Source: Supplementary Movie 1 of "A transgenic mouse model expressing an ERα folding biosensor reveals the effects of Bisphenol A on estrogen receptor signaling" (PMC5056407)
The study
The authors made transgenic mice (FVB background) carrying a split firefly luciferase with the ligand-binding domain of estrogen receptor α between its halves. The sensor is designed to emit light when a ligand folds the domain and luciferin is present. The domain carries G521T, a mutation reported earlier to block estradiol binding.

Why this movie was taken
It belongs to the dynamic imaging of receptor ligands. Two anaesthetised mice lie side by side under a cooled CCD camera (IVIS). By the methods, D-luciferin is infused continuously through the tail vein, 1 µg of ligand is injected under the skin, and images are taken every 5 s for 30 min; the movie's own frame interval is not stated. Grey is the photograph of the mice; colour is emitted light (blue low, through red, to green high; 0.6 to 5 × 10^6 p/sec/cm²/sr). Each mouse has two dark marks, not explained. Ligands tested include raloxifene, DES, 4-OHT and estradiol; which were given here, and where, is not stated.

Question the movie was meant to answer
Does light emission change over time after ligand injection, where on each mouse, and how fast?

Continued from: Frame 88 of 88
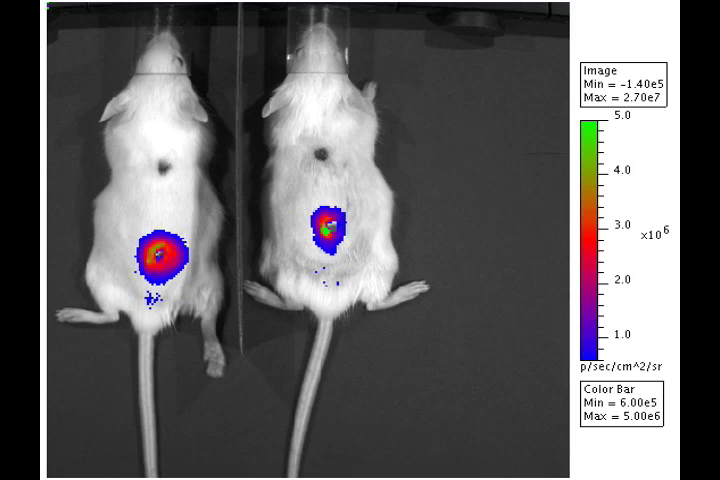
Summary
These mice carry a ready-made sensor: ligand should fold the ERα domain, bring the luciferase halves together and yield light where luciferin, ATP and oxygen are present. Times are in frames; at an unconfirmed 5 s each, the movie would last about 7 min.

Both bodies were dark at frame 1. Tissue beside the right mouse's lower mark emitted by frame 3, reached the scale limit by about frame 17, and in its unclipped surroundings kept rising to a plateau at frames 36–48. The left mouse emitted there from frame 7, reached about 2.5 × 10^6 by frame 25 and levelled off near 5 × 10^6 at frames 52–62. Both then declined slowly. Weaker patches arose on both rumps and thinned, and the left ankle lit early, faded by frame 23 and later only flickered.

Output fell together in both mice at frames 53, 56, 63 and 78, by 22–40% but by the same fraction in each mouse, then recovered almost fully within one or two frames. Altered light collection is likelier than synchronous unfolding, though luciferin interruption remains possible. By frame 88 both lower marks still emitted strongly, but the rumps kept only flecks.

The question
Partly answered. Emission clearly changes over time: it rises around the lower mark on each mouse's back (frames 1, 7, 14, 25), levels off, then falls. Unclipped tissue reaches half its plateau at about frames 14–16 in the right mouse and frame 24 in the left. The right mouse loses close to 30% between frames 47 and 88, the left about 20% between 57 and 88. Both upper marks stay below threshold.

The movie cannot give rates in minutes without a frame interval, and clipping hides the right mouse's true peak. It does not show when or where ligand was injected, or include an identified vehicle control. Ligand-driven folding is therefore likely, but rising luciferin, or better local delivery of it, could contribute.

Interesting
1. Rump tissue loses output relative to the lower mark. Between frames 25 and 47 the right rump patch shrinks by about 30% while unclipped tissue at its mark gains about 15%; by frame 88 both rumps are flecks. The rump may report basal sensor activity or transient ligand. I am fairly sure of the divergence, unsure of its cause. Test: unclipped region measurements, with vehicle and luciferin-only mice.

2. The right mouse responds faster, with a compact crescent, whereas the left builds a broad ring slowly; yet from frame 64 both decline by the same fraction. Different ligands, injection depth or local blood flow could explain the different rises, and a shared luciferin or optical change the matched decline. The pattern is clear, but there is one animal per pattern. Test: swap ligands between mice and repeat, using fluorescently traced injections.

3. Upper marks never emit above 6 × 10^5, despite lying on the same back. They may be vehicle sites, or that skin may have less sensor or luciferin, or the light may be too weak for this scale. In the study's Movies 2 and 3, upper-back sites do emit on displays with lower floors, so upper-back tissue can carry working sensor, though the treatments there are unknown to me. Test: inject ligand and vehicle at swapped sites with a lower display floor, and measure sensor protein in both skin regions.

